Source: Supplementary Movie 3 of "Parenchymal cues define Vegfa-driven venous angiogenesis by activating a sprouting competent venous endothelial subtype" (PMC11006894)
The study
The authors use living zebrafish embryos, including mutants with a Vegfa gain of function, to ask how signals from surrounding tissue act on endothelial cells, the cells lining blood vessels, in the trunk. flt1 encodes a Vegf receptor whose soluble form scavenges Vegf; the mutants lack both soluble and membrane forms.

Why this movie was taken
It follows individual endothelial cells in a venous intersegmental vessel (vISV) of a flt1-/- embryo; a companion movie shows wild type. The reporter is Tg(kdrl:Hsa.HRAS-mCherry; fli1:nEGFP): mCherry outlines the endothelium (apparently shown in grey) and nuclear EGFP marks endothelial nuclei (green). Red, magenta and cyan arrowheads mark individual venous endothelial nuclei. Single panel, confocal time-lapse of an agarose-embedded embryo in tricaine, 3 frames per hour, from 55 to 73 hours post fertilization (printed clock). Scale bar 20 µm.

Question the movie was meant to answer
How do the endothelial cells of a vISV behave over this period when flt1 is lost, and does this differ from wild type?

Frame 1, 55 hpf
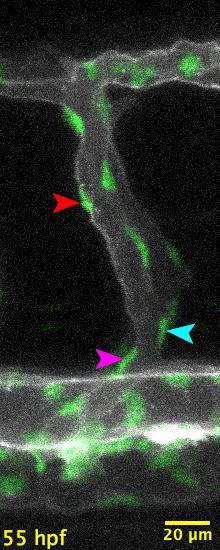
A venous intersegmental vessel runs between the trunk somites, joining the dorsal longitudinal anastomotic vessel (DLAV) above to the posterior cardinal vein below and passing alongside the dorsal aorta at its base. In other zebrafish work, such veins arise when a sprout from the cardinal vein connects to an existing arterial intersegmental vessel, so blood drains ventrally; once flow starts, endothelial cells migrate dorsally against it and venous cells displace arterial ones (PMC6294260). Flt1, especially its neuronal soluble form, normally limits Vegfaa-Kdrl signalling; without it, ectopic sprouts arise from veins (PMC5234075). The movie asks what that does to the position, number and behaviour of individual cells.

At 55 hpf this vessel is already a continuous, wide tube with nine or ten nuclei along it, mostly elongated with the vessel axis, as expected of flattened endothelium. The magenta- and cyan-marked cells sit lowest, just above the aorta, and the red-marked cell lies in the upper half. Inside the outline, a faint lengthwise mCherry edge separates a brighter strip from a dimmer one that runs down to an angular point above the cyan-marked cell. The width may therefore come from two limbs lying side by side rather than from one broad lumen; in the companion movie of another flt1-/- vISV, an arterial and a venous limb join in this way. One frame cannot attribute the width to Flt1 loss, nor show flow or migration.

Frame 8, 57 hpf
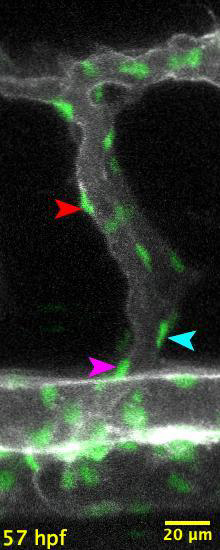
The venous wall is rearranging cell by cell, but the three marked cells have not joined in. The red-marked nucleus holds its place in the upper vessel, while the magenta- and cyan-marked ones stay just above the aorta, with only slight ventral shifts. Two hours of Flt1 loss on film therefore show no dorsal migration by these cells, though the vessel stays continuous.

Around them, the unmarked endothelium is more active. The elongated nucleus opposite the red-marked cell resolves into two around 56 hpf, another profile appears above it from the junction side, and a further one separates from the upper end of the mid-vessel nucleus. By 57 hpf the lower of the upper pair and this mid-vessel profile lie against each other below the red-marked cell, so these two neighbours probably come from different cells. Division is possible for the upper pair, and extra Vegf signalling would favour it, but no clear mitotic figure appears; nuclei sliding apart or rotating into view would look similar.

At the junction with the DLAV, the small gap present since 55 hpf is now more clearly enclosed by mCherry-labelled wall, with a nucleus beside it. Endothelial cells are probably reshaping this connection, either leaving a small loop or splitting the lumen. The angular point above the cyan-marked cell persists without extending into a sprout.

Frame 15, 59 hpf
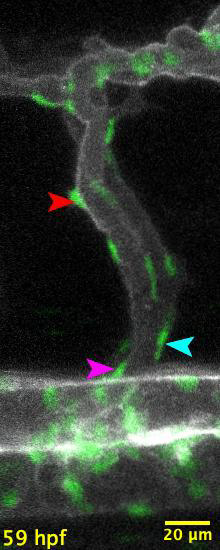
The unmarked endothelial cells are settling into the venous wall as it smooths, while the marked cells still do not migrate dorsally. Of the two neighbouring nuclei that met below the red-marked cell, one crosses to the red-marked wall by about 58 hpf and lengthens along it ventrally, while the other remains higher and becomes thinner. Because they approached each other from opposite directions around 56 hpf, they are more likely to be passing neighbours than daughters. A mid-vessel nucleus also stretches and shifts roughly 9 µm ventrally, so cell movement here is not uniformly toward the DLAV.

The angular point above the cyan-marked cell draws back by about 5 µm and blunts, so it did not become a sprout; loss of Flt1 has not sustained this protrusion. The red-marked cell only bulges outward at a bend, and the cyan- and magenta-marked cells stay just above the aorta.

At the DLAV, the enclosed gap persists. The single large nucleus on the neighbouring wall becomes three-lobed around 58 hpf, then resolves into one that stretches along the DLAV away from the vein and one or two smaller ones that stay at the junction. Division or overlapping cells coming apart could explain this; either way the junction is still being remodelled.

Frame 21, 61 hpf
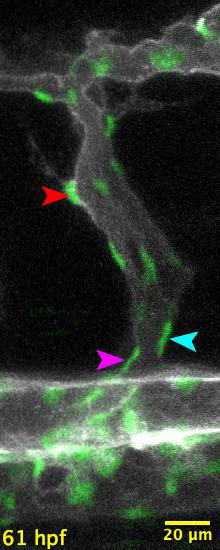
The red-marked venous endothelial cell has begun to sprout. From the bulge holding its nucleus, a thin mCherry-positive process appears around 60 hpf and by 61 hpf reaches roughly 30–37 µm, out of the vessel and dorsally toward the DLAV. The nucleus stays at its base, so the cell is extending a tip-cell-like process before moving its body; in other flt1 mutant work, nuclei also lay close to the sprout origin (PMC5234075). Its faintness suggests a filopodium-like strand without a lumen. Vegfaa-Kdrl signalling drives such venous sprouts, so surplus Vegfa without Flt1 is a probable cause. No comparable process leaves the upper vessel in the wild-type companion movie, though that is one vessel.

Other cells are protrusive too: a fine process beneath the DLAV reaches farther from the junction gap. The angular wall point opposite has re-formed, so its earlier retraction was temporary, and the nucleus beside it has thinned.

Dorsal migration also starts low in the vein, first in an unmarked cell. A dim nucleus just above the magenta-marked one climbs about 15 µm along the wall, while the magenta-marked nucleus edges dorsally by about 6 µm, mostly late, and the cyan-marked cell barely moves.

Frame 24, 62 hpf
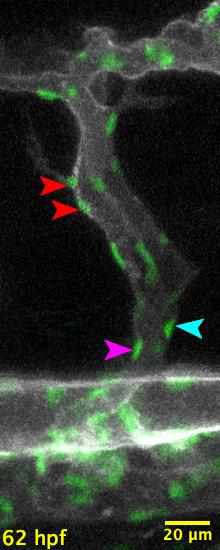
The red-marked endothelial cell divides, and it does so without withdrawing its sprout: the process lengthens to about 40–45 µm as two thin parallel strands during the division. Within about 20 minutes the cell's compact nEGFP signal blurs and mixes with brighter mCherry around a thickened cell body, as expected when a mitotic cell rounds and its nuclear envelope opens. Two smaller nuclei then resolve and separate along the vessel to roughly 12 µm: one at the base of the process, the other ventral in the wall. The bulge at 61 hpf may therefore partly have been rounding before mitosis. In other zebrafish work, dividing tip cells can leave one daughter leading and one trailing; this geometry would allow that. Excess Vegfa signalling may favour both sprouting and division, but an unmarked cell in the wild-type vein of the companion movie appears to divide at about 58 hpf, so division alone does not mark the mutant.

Just above the aorta, the magenta- and cyan-marked cells now both move dorsally by about 5 µm, against the expected venous flow. The magenta nucleus shortens early in its shift, and a faint nuclear profile becomes distinct below the cyan-marked cell, its origin unclear. Near the DLAV, the junction gap rounds into a clearer opening, consistent with continued remodelling.

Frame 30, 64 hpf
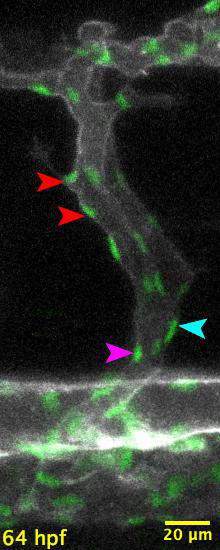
After division, the two red-marked daughters stay in the venous wall and spread apart from about 12 to 17 µm, the upper one holding the sprout base and the lower one shifting ventrally. The sprout does not advance: its long process shortens to roughly 20–25 µm and ends in a ragged, dim tip. The upper daughter is probably still probing, without moving its body outward, so surplus Vegfa signalling, if it drives this protrusion, has not yet committed it to steady growth.

Dorsal migration continues in unmarked cells. The nucleus beneath the DLAV climbs steadily by about 10 µm to the junction, where a side process begins, and another on that wall, above the angular point, moves up by about 8 µm. A neighbour between them drifts ventrally, so movement remains cell-specific. The dim nucleus that had been climbing from just above the aorta reaches the mid-vessel cluster by about 63 hpf. The long profile there then stretches and resolves into several, so an arriving cell overlapping and separating is a better explanation than division. Along the middle of the vessel the inner mCherry edge also sharpens into a line around 63 hpf, making two parallel compartments, or two overlapping tubes, easier to tell apart.

The cyan-marked nucleus lengthens along the wall while the magenta-marked one holds, so their earlier dorsal shift has paused.

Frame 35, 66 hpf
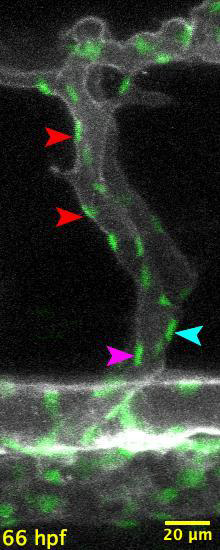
The upper red-marked daughter migrates dorsally within the venous wall and leaves its sprout behind. Its nucleus bends around the sprout base, lengthens, then climbs about 20 µm, fastest around 65 hpf, while its sister stays put; their separation grows from about 17 to 37 µm. The daughters do behave as leader and follower, as suggested at division, but the leader takes the vessel wall toward the DLAV, probably against blood flow, rather than the outward path. The process meanwhile retracts to a hooked stub of about 10 µm, which may now be a trailing remnant. Flt1 loss has therefore not sustained this sprout, though it may still favour motility.

Beside it, an unmarked nucleus spreads and dims, then two profiles separate along the vessel, suggesting another division, although overlapping nuclei remain possible. Farther down, paired nuclei separate, one drifting ventrally. The nucleus by the DLAV gap moves up its rim, off the side process. The magenta- and cyan-marked cells remain at the root.

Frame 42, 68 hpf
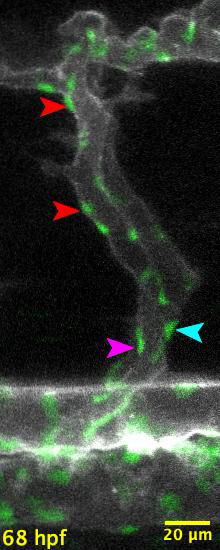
The upper red-marked daughter keeps migrating dorsally within the venous wall, so its departure from the old sprout was a sustained move. Its nucleus climbs about 13 µm at a fairly steady pace and nears the DLAV junction, closing on the nucleus ahead, while its sister barely moves; they are now almost 50 µm apart.

Other cells now join the dorsal drift: the nucleus trailing the leader rises 6–7 µm and settles against the wall, and two nuclei near the sister rise by similar amounts. This would fit endothelial cells streaming against venous flow, though others stay put. The magenta-marked cell advances about 5 µm, mostly late; the cyan-marked one holds.

Protrusion also resumes without the leader. The sprout stub broadens into a dim sheet, and a faint new process appears beside the trailing nucleus, which may own it; surplus Vegfa signalling is a plausible driver. At the DLAV gap, the rim nucleus climbs out toward the DLAV while the side process shortens.

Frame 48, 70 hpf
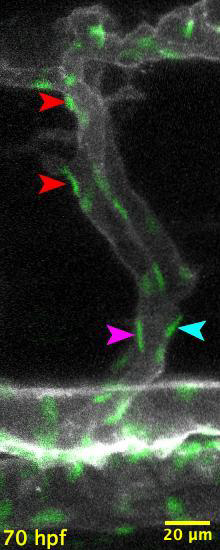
Dorsal migration spreads to the follower: the lower red-marked daughter, nearly stationary since division, now climbs about 12 µm within the venous wall. It starts slowly and merges for about an hour with an unmarked nucleus rising from below, before the upper of the two lengthens and pulls ahead after about 69 hpf, reaching the sprout base. That this is the daughter rests on the authors' arrowhead and on the two nuclei keeping their order. The leader scarcely advances and stalls below the DLAV junction, so the daughters close from nearly 50 to about 36 µm. The unmarked nucleus behind the leader climbs about 10 µm, fastest at first, and queues behind it. Crowding at the junction may contribute to the stall.

Lower down, two unmarked nuclei rise roughly 10 µm and the magenta-marked one about 3 µm, while the cyan-marked cell stays put. A further nucleus, newly visible below the magenta-marked cell, rises clear of the aorta's upper edge around 69 hpf, so the column is probably being fed from the segment nearer the cardinal vein. A loose upstream stream, probably against venous flow, fits better than isolated movements.

The two side processes lengthen to about 25 µm, and their dim tips seem to meet around a gap, perhaps a nascent loop. The trailing nucleus has left their base, so its ownership of the newer process is less certain.

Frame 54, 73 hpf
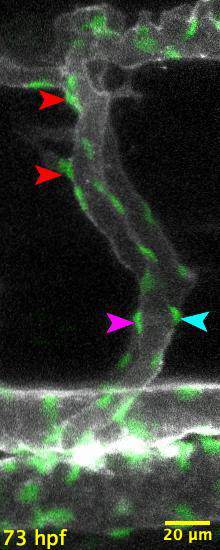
The stream of dorsal migration now includes the cyan-marked cell: nearly fixed since about 64 hpf, it climbs steadily by about 6 µm, alongside a similar advance by the magenta-marked cell. Mid-vessel, unmarked nuclei move farther. One rises about 13 µm from the bend; another slides away from its neighbour after 71 hpf and climbs some 12 µm into the space below the leader. The red-marked leader remains stalled, nearly touching the nucleus ahead, which keeps crowding at the DLAV junction plausible.

The follower takes a different route. Its nucleus shortens and shifts about 5–7 µm out of the wall into the base of the side processes, so it, rather than the leader, may now supply that sprout. The processes persist but stay dim, with no clear lumen, so a loop remains unproven.

Over 18 hours without Flt1, these venous cells show division, protrusion and mostly dorsal migration. Dorsal migration itself does not need Flt1 loss: in the wild-type companion movie, over the same hours, the marked venous cells climb about 25, 25 and 80 µm. Excess Vegfa signalling is therefore a better candidate cause for the sprouting than for the climbing.

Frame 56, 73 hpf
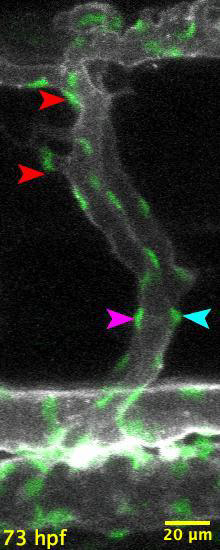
The lower red-marked daughter now leaves the venous wall and moves into the side sprout, strengthening the suggestion that it, not the leader, supplies that sprout. Over about 40 minutes its nucleus first tilts outward along the process, then turns upright beyond the wall, ending roughly 9 µm from where it started. A dark gap now separates most of it from the vessel, with only a faint mCherry bridge at the base. The cell body is therefore probably following its protrusion, as in sprouting, whereas its sister abandoned the same site for the wall. Excess Vegfa signalling without Flt1 could favour this exit, but the dim process shows no clear lumen or stable connection.

Elsewhere the leader stays stalled below the DLAV, and the magenta- and cyan-marked nuclei shift dorsally by no more than about 2 µm. Two sister cells thus end with different fates of position, one in the vein and one in a sprout. In the wild-type companion movie the marked venous cells also climb, but all three remain in the vessel wall, so this exit is the clearest difference between the two vessels.

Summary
A vISV drains blood from the DLAV to the cardinal vein, and its endothelial cells can divide, rearrange or sprout while the tube stays continuous. Flt1 normally traps Vegfa, so its loss should leave more for Kdrl-type receptors. From 55 to 59 hpf the marked cells barely moved while unmarked neighbours rearranged. The red-marked cell extended a process at about 60–61 hpf, which reached about 40–45 µm while the cell divided by 62 hpf. From 64 to 68 hpf its upper daughter left the sprout base and climbed the venous wall, then stalled below the DLAV. The lower daughter climbed from 68 to 70 hpf and moved into the side sprout by 73 hpf. Other cells mostly drifted dorsally, probably against flow, beginning with an unmarked cell just above the aorta at 59–61 hpf: over the movie the magenta-marked nucleus rose about 20 µm and the cyan-marked one about 6–7 µm, after an early ventral shift. The sprout retracted, regrew and stayed dim, with no visible lumen.

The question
The movie answers the first half well for one vessel. Without Flt1, its venous endothelial cells migrate mostly dorsally, at least one divides (61–64 hpf), and a daughter leaves the wall for a side sprout (70–73 hpf). The behaviour is uneven: sisters separate, the cyan-marked cell is static for hours, and some neighbours drift ventrally. The second half can be judged only against the wild-type companion, one vessel each. There the marked venous cells climb about 25–80 µm over the same hours, and an unmarked cell appears to divide at about 58 hpf, so dorsal migration and division are not mutant-specific and this mutant shows no sign of faster climbing. The wild-type vein is about half as wide, holds roughly six nuclei above the aorta, and sends no comparable sprout from its upper half; a thin strand touching it midway up the trunk is probably a neighbouring lymphatic precursor. Lateral exit into an ectopic sprout is thus the likeliest mutant-specific feature, in keeping with published ectopic venous sprouting in flt1 mutants, of which 45% of the initiations retracted (PMC5234075). Excess Vegfa signalling is a probable cause that this movie does not measure. Overall: partly.

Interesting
First, sister cells took different paths: one abandoned the sprout for the wall, the other later occupied it. The division and separation are clear, though identity during the later nuclear overlap rests on the arrowheads. Unequal Vegf receptor or Notch activity could explain this; a live signalling reporter, with single-cell photoconversion, would test it.

Second, nuclear profiles between the aorta and DLAV rise from nine or ten to roughly fifteen. Only the red-marked division is clear, and an unmarked cell at about 65 hpf is a probable second. At least one nucleus rises into view from behind the aorta around 68–69 hpf, so entry from the cardinal vein side also contributes, and overlapping nuclei inflate the change. I am moderately sure of the rise. Faster 3D imaging, photoconverted cardinal vein cells and a division block would separate these.

Third, a gap persists at the DLAV junction, and a lengthwise mCherry edge divides the vessel into a brighter and a dimmer strip from 55 hpf onward, sharpening into a line from about 63 hpf. This could be two limbs side by side, since a companion movie of another flt1-/- vISV shows arterial and venous limbs joining, or a lumen partition or overlapping walls. The edge is certain; its nature is not. Junction labelling, an arterial-venous reporter, tracer angiography and 3D reconstruction would decide.

